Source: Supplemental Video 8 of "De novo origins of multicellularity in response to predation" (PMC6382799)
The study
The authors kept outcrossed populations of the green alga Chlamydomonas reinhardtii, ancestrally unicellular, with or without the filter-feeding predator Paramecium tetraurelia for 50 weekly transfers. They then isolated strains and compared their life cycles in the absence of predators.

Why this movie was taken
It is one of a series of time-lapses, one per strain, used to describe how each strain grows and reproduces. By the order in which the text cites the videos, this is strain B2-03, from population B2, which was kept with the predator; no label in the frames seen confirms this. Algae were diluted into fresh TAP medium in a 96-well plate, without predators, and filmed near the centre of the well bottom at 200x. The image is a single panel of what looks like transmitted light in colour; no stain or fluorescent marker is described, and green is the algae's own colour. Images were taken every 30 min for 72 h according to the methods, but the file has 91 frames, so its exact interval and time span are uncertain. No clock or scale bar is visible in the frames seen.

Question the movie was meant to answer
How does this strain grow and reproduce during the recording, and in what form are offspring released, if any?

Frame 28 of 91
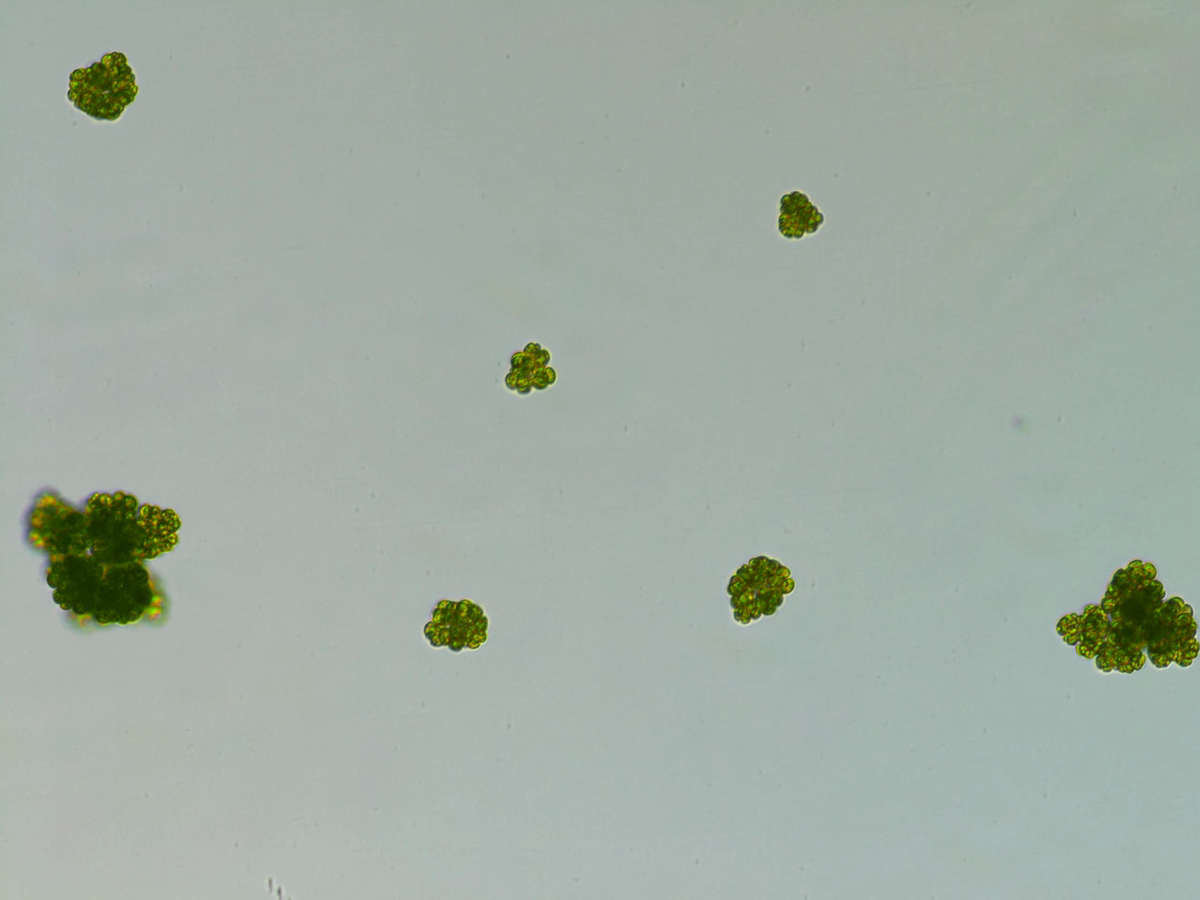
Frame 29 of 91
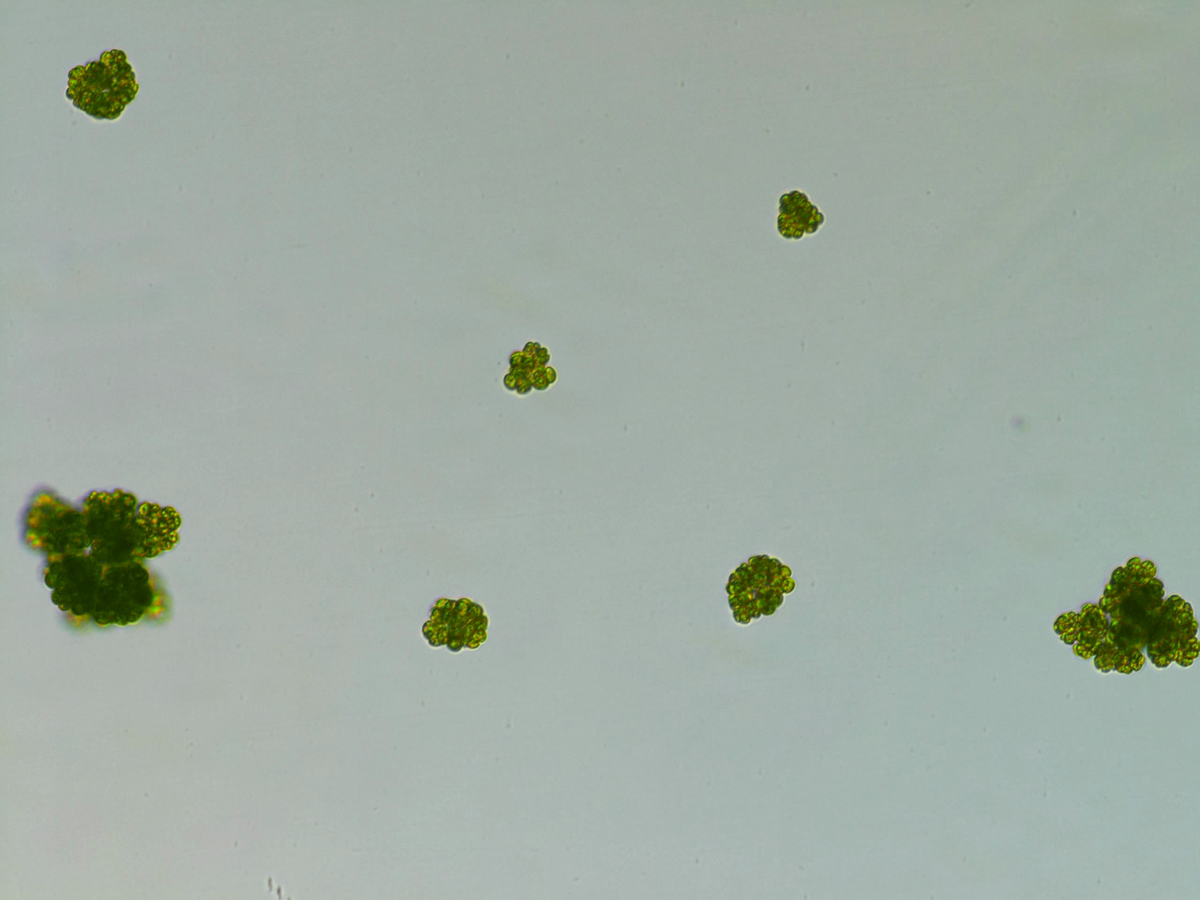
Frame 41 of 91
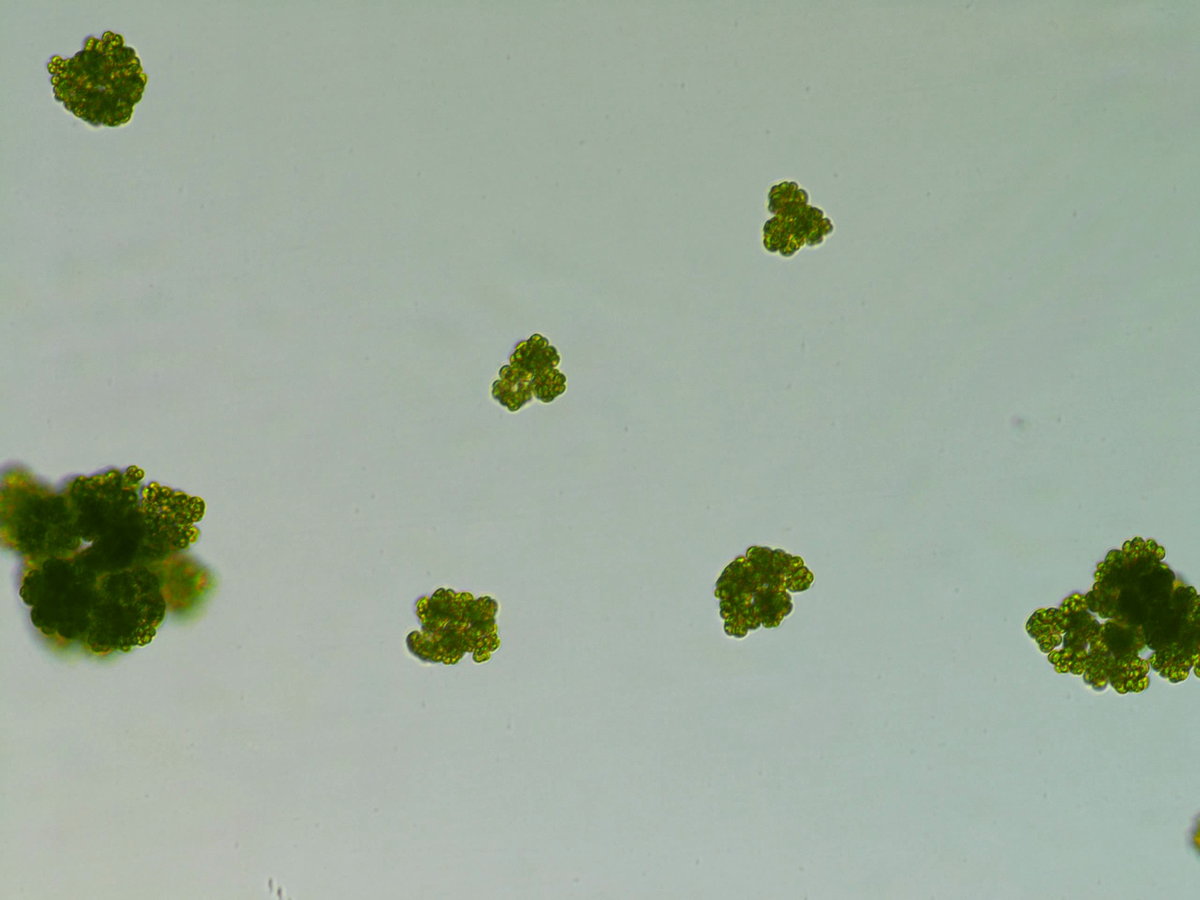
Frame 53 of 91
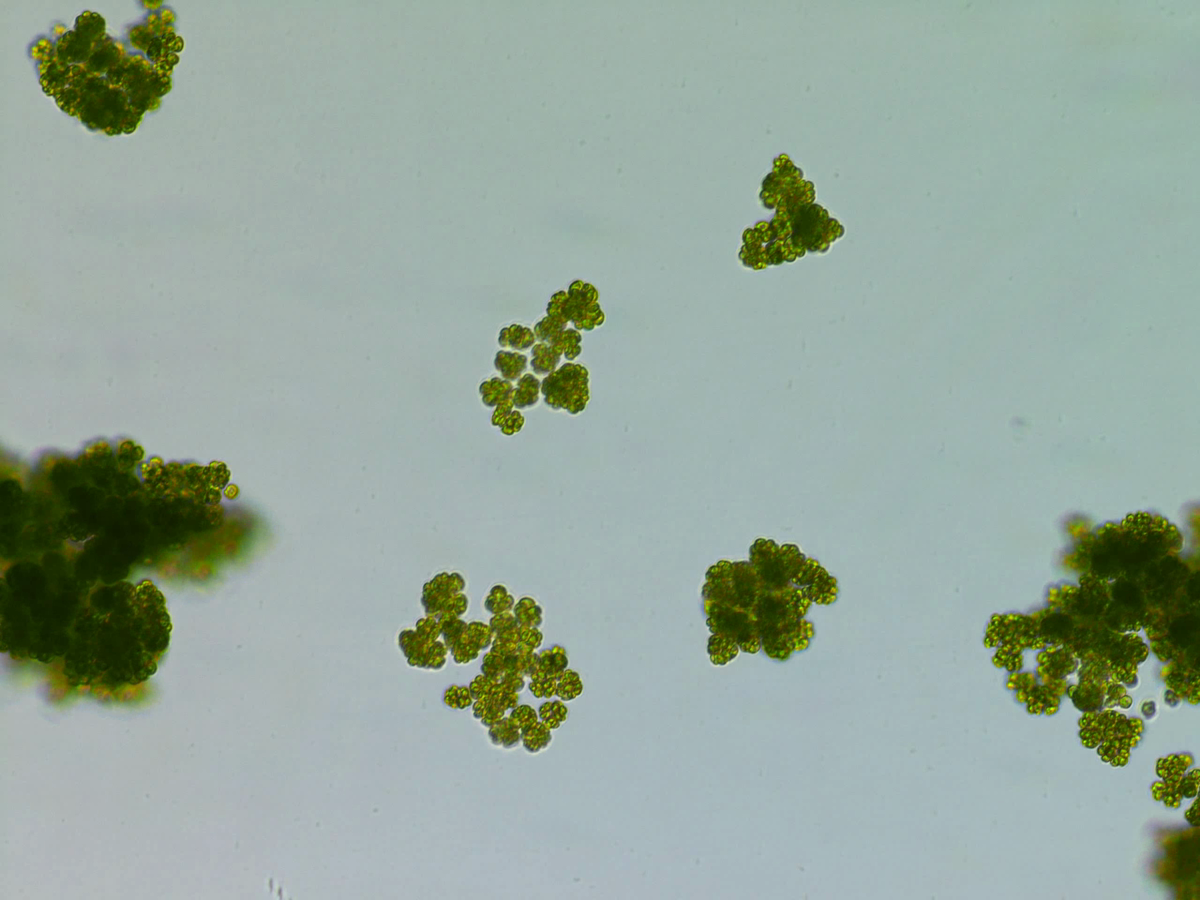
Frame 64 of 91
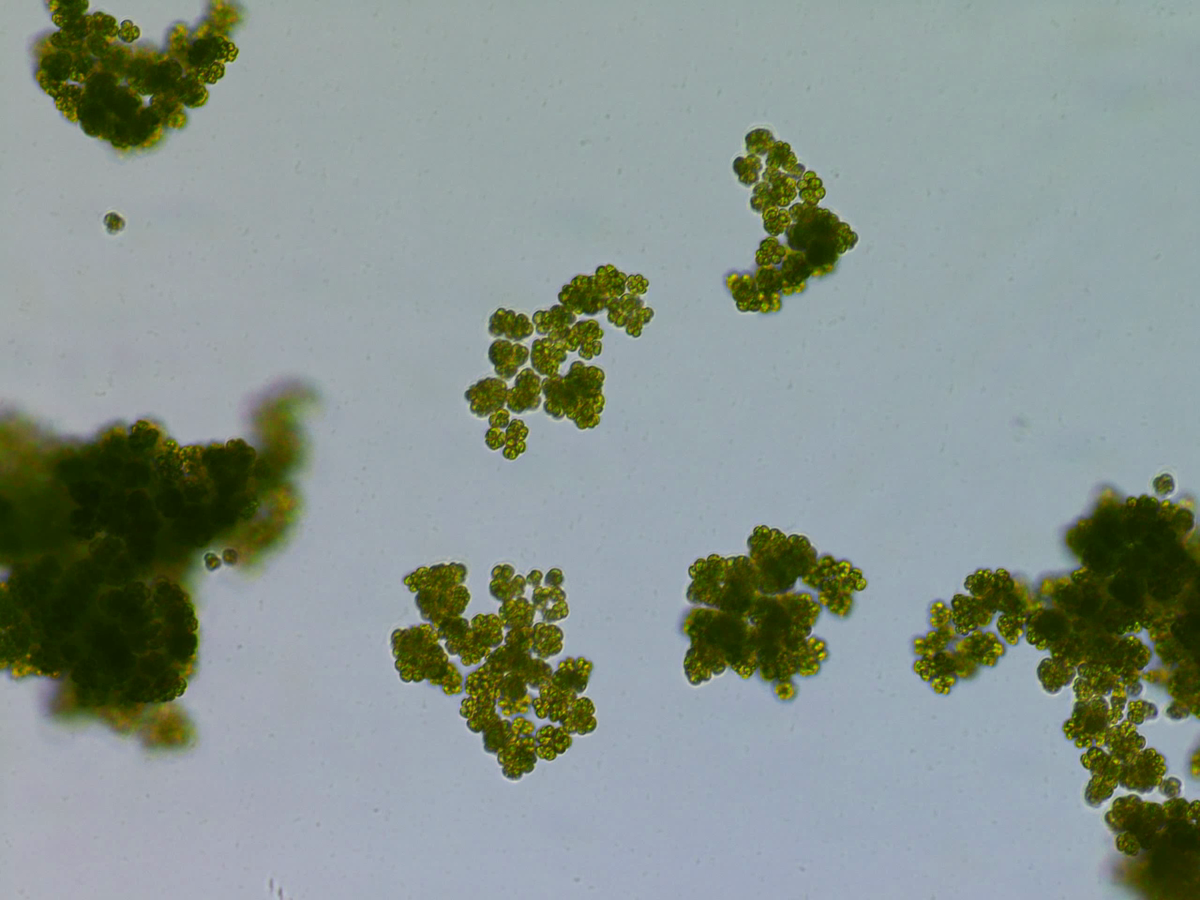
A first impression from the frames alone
Groups of very different size begin to open within the same short window. Seen: after about 40 frames of growth with little loosening, the middle group opens from about 41, the lower-left at 43-46, the upper-left and right-edge clusters loosen from about 47, and the three-lobed group from 51-53. Their sizes at opening differ several-fold, so no single size threshold fits. Inference: a shared timer could act, such as time or number of division rounds since dilution, or a secreted wall-lytic enzyme building up in the medium. Lytic enzymes released at hatching are known in Chlamydomonas, but none is shown here.

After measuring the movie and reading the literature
Algal clusters start opening together, lobe by lobe
In one well, six of seven clusters of an evolved multicellular alga began to come apart within about 12 frames of a 91-frame film although their sizes differed almost fivefold, but two well-resolved clusters opened lobe by lobe over many frames and a sister strain did not show a shared window, so the cause is untested.

First, what is missing: there was no replicate well of this strain, no medium exchange, no conditioned medium and no change in starting density. The cause of opening is therefore untested.

What is seen is a coincidence among groups. Seven clusters grow at nearly the same rate, doubling in projected area every 12.9-14.2 frames. Six of the seven first show gaps between frames 41 and 52: the middle and right-edge groups at about 41, lower-left at 44, upper-left at 46, lower-centre at about 49 and three-lobed at 52. The largest changes shape at about 56, but it is blurred and clipped. Area at opening differs 4.7-fold among the six, and starting size does not predict the frame (Spearman 0.14, n = 7). I first put the lower-centre group at 60-64; a closer look shows a slit by about 50, so this measurement went against my earlier doubt. A crude post hoc check gives about 1% for such clustering, or 9% for a weaker criterion with the lower-centre group read late.

The opening is not one brief event. In both groups whose lobes could be followed, lobes open in turn: in the middle group at 41, 47-48 and about 62-66, and in the three-lobed group two lobes in the fifties while the third stays compact.

The comparison with sister strains is thin. In Video 9, five groups spread over about 36-66, the single-cell founder last. That argues against a fixed time since dilution, but it is another strain, and one automated measure weakens the size order. Video 7 has too few groups.

The likeliest account is ordinary delayed hatching: each lobe is a nest of daughters that opens after its own growth and divisions, and equal growth from similar starts makes first openings overlap. The mother-wall identity is the authors' statement. Fold growth at opening varies twofold, so it is no strict count, and in this movie growth and time are confounded. A dissolved enzyme is less likely, because touching lobes open about 20 frames apart, yet it is not excluded. Collapse of stacked cells probably contributes.

The source paper shows clusters breaking into multicellular pieces and plots piece sizes, and I found no opening times. The nearest outside paper I opened, PMC5790280, gives a burst size of 16 cells; delayed hatching is known from fap265 and metalloproteinase mutants. What is left is a descriptive timing result from seven groups in one well.

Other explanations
1. Common timer counted from dilution (about 15%). For: 6 of 7 groups begin within 41-52 regardless of size. Against: lobes of M differ by about 22 frames; movie 9 spreads wider (SD 12.8 versus 5.7 frames, one-sided F p = 0.04, n = 5 and 7, by-eye frames, different strain); the inoculum was growing exponentially. A count of division rounds, which the first reader also named, is part of the best explanation and is not refuted.

2. Wall-lytic enzyme building up in the medium (about 10%). For: the shared start in one well; trans-acting sporangin is proposed in print for late hatching of fap265. Against: M's right lobe touches opened lobes for about 20 frames before it splits, and T's right lobe never visibly opens. Local readiness or gradients could hide it. Untested, so not excluded.

3. Mechanical splitting or collapse of a stack (about 10% as main cause; likely contributes). For: LL rearranges between frames 43 and 44 (log-area +0.14, then +0.32). Against: M's first lobe opens in place.

4. Stage shift, focus or splice: rejected for the openings at 41-46; focus does limit UL and BL.

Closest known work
PMC6382799 (source, opened in passages): same movie, same break-up into multicellular pieces. Left as new: when each group and lobe opens.
PMC5790280 (opened in passages), nearest outside the source: evolved multicellular C. reinhardtii release motile unicellular propagules when a colony reaches a characteristic burst size of 16 cells. Differs: here first opening is not set by whole-group size (7 groups) and pieces are multicellular.
PMC5607191 (opened in passages): fap265 mutants hatch late and form clumps; authors name mechanical rupture or neighbours' sporangin. Same candidate causes, different strain.
PMC11638089 (opened in passages; commentary on Kim et al. 2024): slow hatching with low metalloproteinases gives palmelloids. Likely mechanism class, not tested here.
PMC6124120, PMC13525550, PMC10250200: search openings only.

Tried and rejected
My first reading of LC as opening only at 60-64 was rejected at higher zoom. Solidity as sole onset measure fires on buds. Gap fraction stayed flat in BL and nearly flat in UL, so it fails in dark stacks. Watershed of lobes failed. Stage shift as cause of LL's jump rejected. Tracked areas after groups merge (R at 56, LC and R at about 71) not used. Movies 1 and 5 show released single cells by about frame 15 and 10 but no clusters of this type. A check was an empty test.

